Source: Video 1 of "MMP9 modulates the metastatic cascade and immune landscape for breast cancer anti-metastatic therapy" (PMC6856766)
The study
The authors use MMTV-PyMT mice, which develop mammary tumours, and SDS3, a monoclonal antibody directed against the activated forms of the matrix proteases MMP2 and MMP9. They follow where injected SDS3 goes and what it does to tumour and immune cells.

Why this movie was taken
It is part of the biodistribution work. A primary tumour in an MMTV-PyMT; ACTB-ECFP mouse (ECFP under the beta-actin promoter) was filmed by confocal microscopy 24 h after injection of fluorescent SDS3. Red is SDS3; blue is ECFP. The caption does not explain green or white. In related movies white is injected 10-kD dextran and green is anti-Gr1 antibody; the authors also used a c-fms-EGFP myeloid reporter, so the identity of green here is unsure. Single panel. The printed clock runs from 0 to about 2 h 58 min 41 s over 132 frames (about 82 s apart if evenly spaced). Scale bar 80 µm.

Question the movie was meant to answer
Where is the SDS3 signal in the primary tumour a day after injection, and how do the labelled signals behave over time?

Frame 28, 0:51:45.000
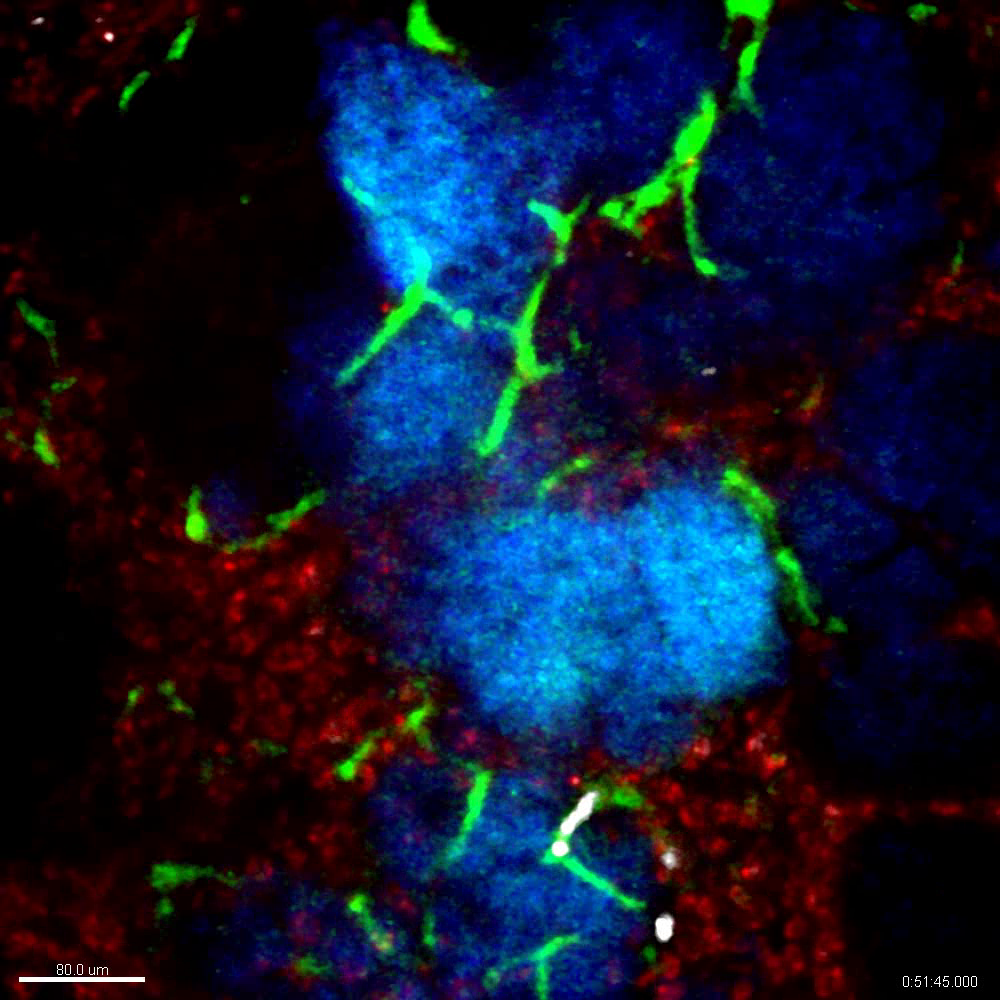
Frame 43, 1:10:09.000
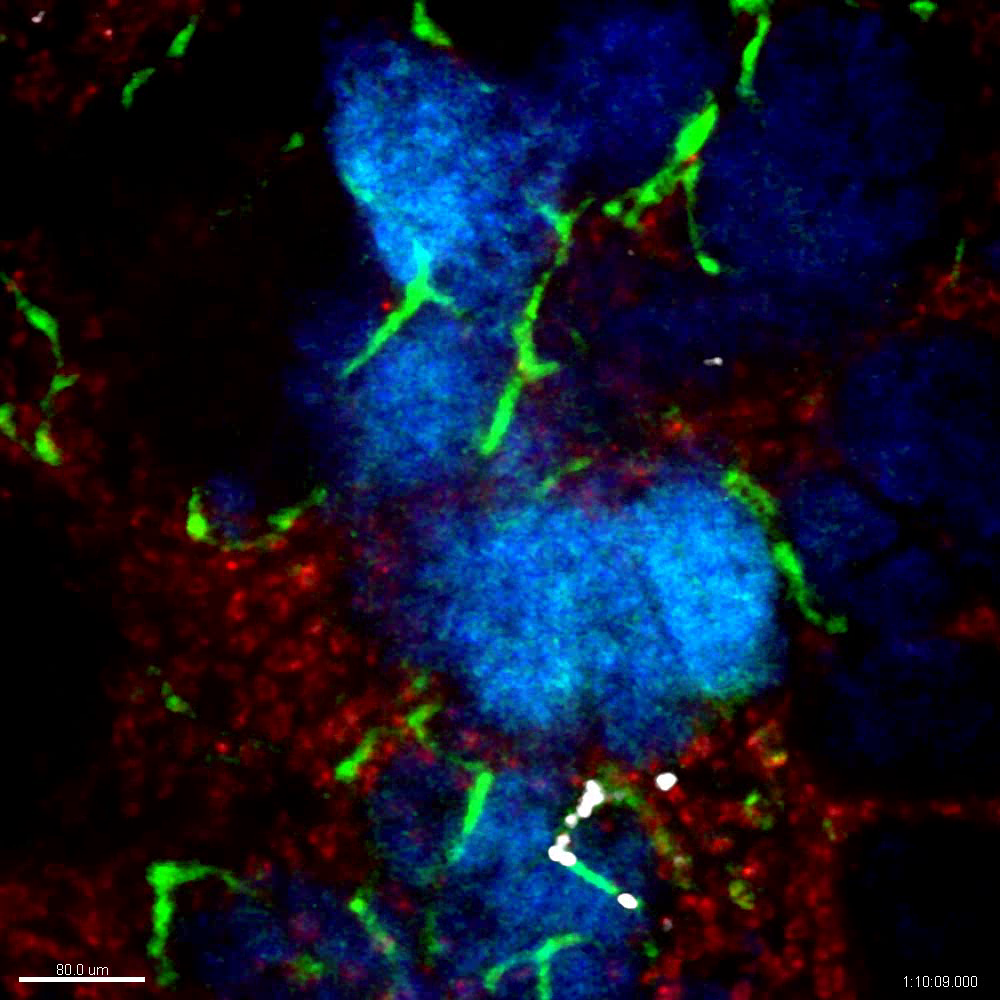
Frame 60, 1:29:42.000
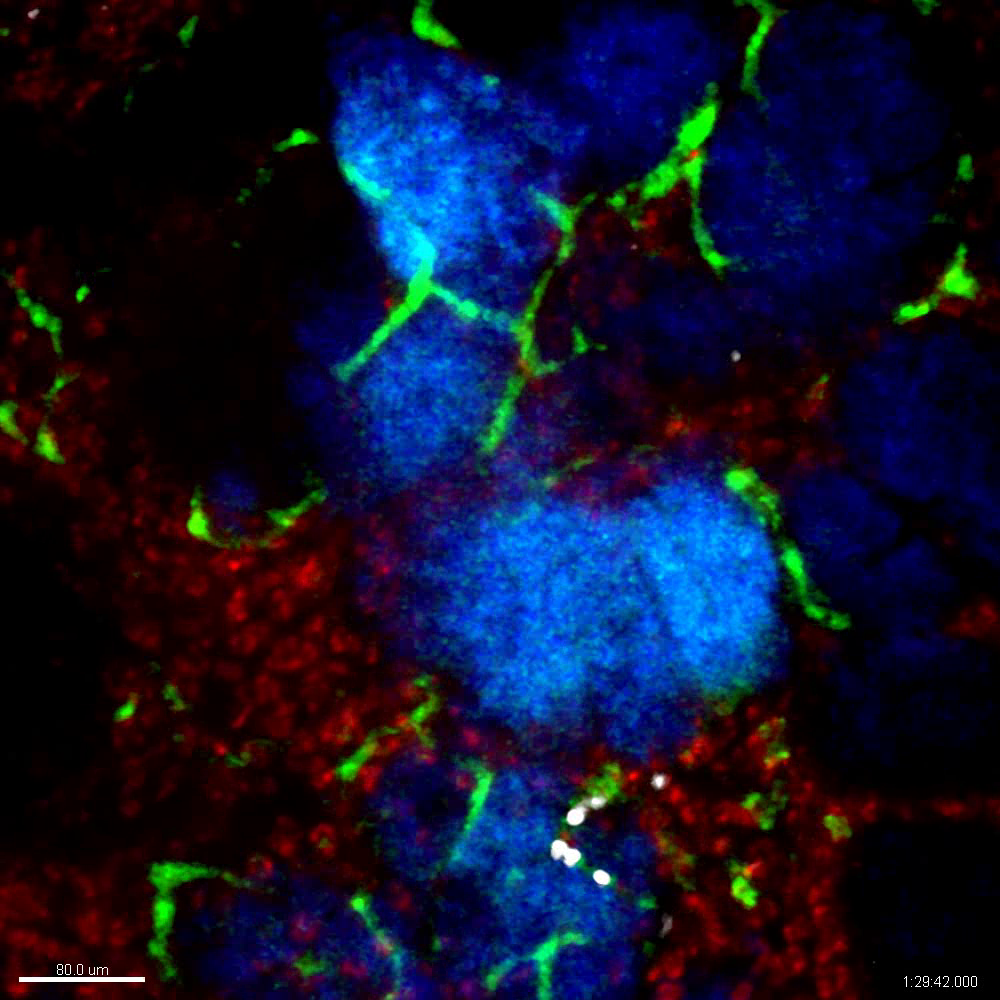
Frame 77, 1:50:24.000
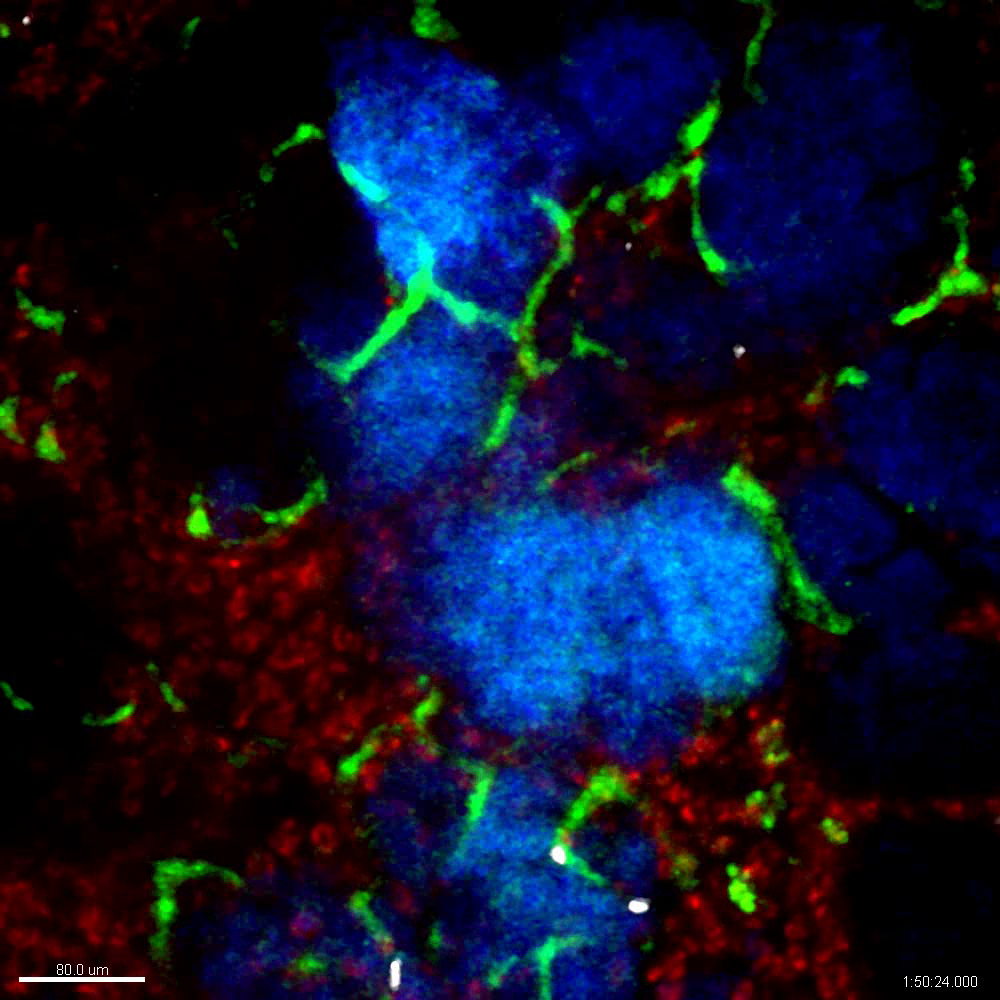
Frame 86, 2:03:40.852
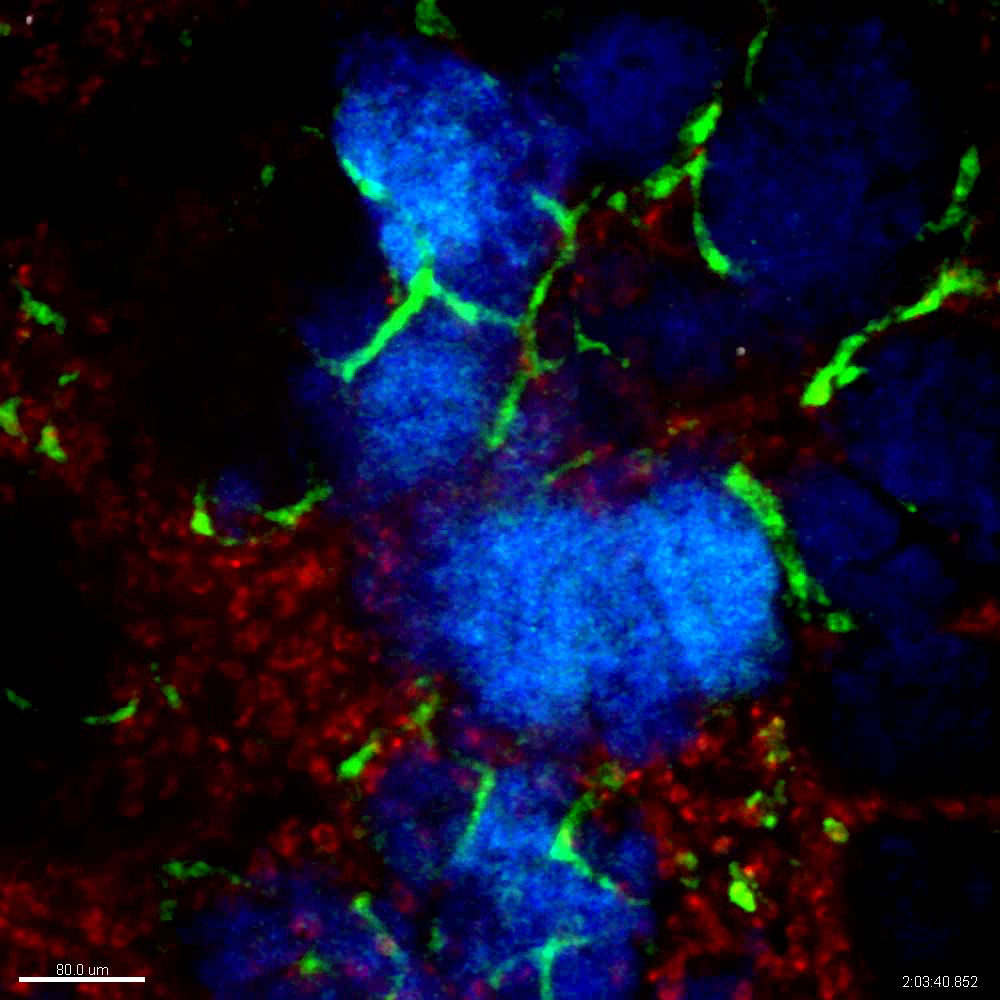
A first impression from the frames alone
One tumour vessel is occupied by leukocyte-sized cells in repeated waves, including a single-file column, while neighbouring tracer-filled vessels stay almost empty of them. Frames show a clump from 0:20:42, a column at 0:32:12 that splits at 0:59:48, thinning by 1:36:36, refilling by 1:46:57, clearing by about 2:02, then single bodies from about 2:07 and again from 2:45:49. Other vessels carry at most occasional bodies. Inference: this segment is a reversible trap because of narrow calibre, branching geometry or inflamed endothelium. The white label is not identified, so neutrophil or monocyte identity is only plausible.

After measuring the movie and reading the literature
White blood cells crowd one tumour capillary
In one movie of a mouse breast tumour, Gr1-labelled white blood cells crowded a single small vessel, often standing still, for about an hour and a half and came back later in ones, while the other visible vessel pieces stayed nearly free of them; whether they blocked the blood flow was not measured.

First, what could not be tested: blood flow, red cells and adhesion were not imaged, and none of three other movies opened carries a separate Gr1 signal in perfused tumour vessels. This is one vessel in one animal.

The observation itself is real. A V-shaped capillary around the lowest nest is the only one of 37 tracer-filled pieces occupied by white bodies in more than 10% of frames (72%). Thirty-one pieces hold none. The pieces are not all separate vessels, and only one plane is seen.

The first reader could not name the white bodies. The Fig 3A key does: Gr1+ cells, with green as 70 kD dextran injected on stage. They measure about 10 um. The paper says such cells mostly resemble neutrophils in this model.

The history is one long jam, one refill and two small returns. Cells clump at 0:20:42, form a column by 0:32:12, break up at 0:59:48, thin by 1:44:39, refill at 1:46:57 and are gone near 2:02; one or a few return from 2:06 and 2:46. Of 19 tracks, 7 stand still, 7 creep onward at 1.7-3.3 um/min and 5 are intermediate, one of them backward. The linker favoured onward steps, and white appears to retreat up the vessel in frames 77-81. Active crawling is therefore a serious rival to passive plugging.

Did the jam change flow? The evidence is mixed. Of four large dextran steps beyond the corner, two coincide with column arrival (58 to 222) and breakup (234 to 52), one is plausible and one has no matching event. Refocusing does not explain them. But the limb was dim with an earlier clump in place, only moderate at highest occupancy, and bright when nearly empty; a vessel without white cells also changed strongly. A plasma gap beyond a plug is possible for frames 19-34, not shown.

Why this vessel? Narrow calibre is not supported. Branching, inflow, adhesion and effects of the injected antibody are open.

The source paper shows these cells in a still without discussing them in the passages read. Retention of Gr1+ neutrophils in capillaries is known around skin infection, and recurrent stalling in brain. What remains new is the tumour setting, and a recalled tumour report could not be retrieved. I call it a new case of a known kind. Red-cell line scans, a non-antibody neutrophil reporter and integrin blockade would decide.

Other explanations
1. Crawling or adhesion without blocking flow. For: 1.7-3.3 um/min, arrests, one backward track and apparent retreat at frames 77-81. Against: single-file packing of a narrow lumen and two coincident dextran steps. 40%; can coexist with partial blockage.

2. Inflow: the segment is fed by a leukocyte-rich branch, or flow is low for upstream reasons and cells merely collect. For: white bodies near this vessel before tracer (frames 1-8); dim dextran before the column; limb brightness not following occupancy. Against: steps at 18->19 and 34->35 coincide with column movement. 35%; cannot be separated here.

3. Preparation: anti-Gr1 antibody, surgery, anaesthesia or light made cells stick. For: labelled antibody in vivo, one animal. Against: only 1 of 37 pieces affected. 15-20%; untested.

4. Platelets, dextran clumps or tumour cells. Against: figure key, 10 um bodies, white present before dextran. Under 6%.

5. Focus, drift or splice. Against: masked correlation 0.979-0.992 at the four dextran steps. Under 3% for these steps.

6. Other depths: vessels outside the plane may hold cells. Untested.

These overlap and do not sum to one.

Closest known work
Nearest opened: PMC4192594. Gr1-labelled neutrophils retained and crawling in skin capillaries around S. aureus beads, moving with and against flow; 35-40% of capillaries unfilled by FITC-albumin; integrin blockade released them. Same: Gr1+ cells retained in capillaries. Differs: infected skin, many vessels, perfusion and adhesion tested. Left as new here: a spontaneous mammary tumour and one vessel followed for three hours.

PMC13334891 (opened): brain capillary stalling review; stalled capillaries tend to stall again. Same: transient, recurrent. Differs: brain, days to weeks.

PMC8754422 (opened): no passage matched. PMC11710454 (abstract opening only): about 2% of cortical capillaries stalled by neutrophils in APP/PS1 mice. PMC6508667 not available.

Memory only: a 2025 report of neutrophils occluding tumour vessels; title search did not retrieve it, so unchecked. It may already make the tumour case known.

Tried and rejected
Narrow calibre: V mask width 9.9 um lies within the range of empty pieces. A general rule that dextran beyond the cells is bright when the vessel is plugged and dim when open: rejected, block averages run against it. Strictly one-way travel: withdrawn (one backward track, apparent retreat at frames 77-81, biased linker). Focus or splice at the dextran steps: unmasked red correlation fell to 0.815 at 18->19 but was 0.983 with white and vessel pixels masked. Repeated frames: none. Even timing: rejected. Tracer-aggregate identity: rejected by figure key and pre-tracer presence. Replication in V8, V7, V3: labels do not allow it.

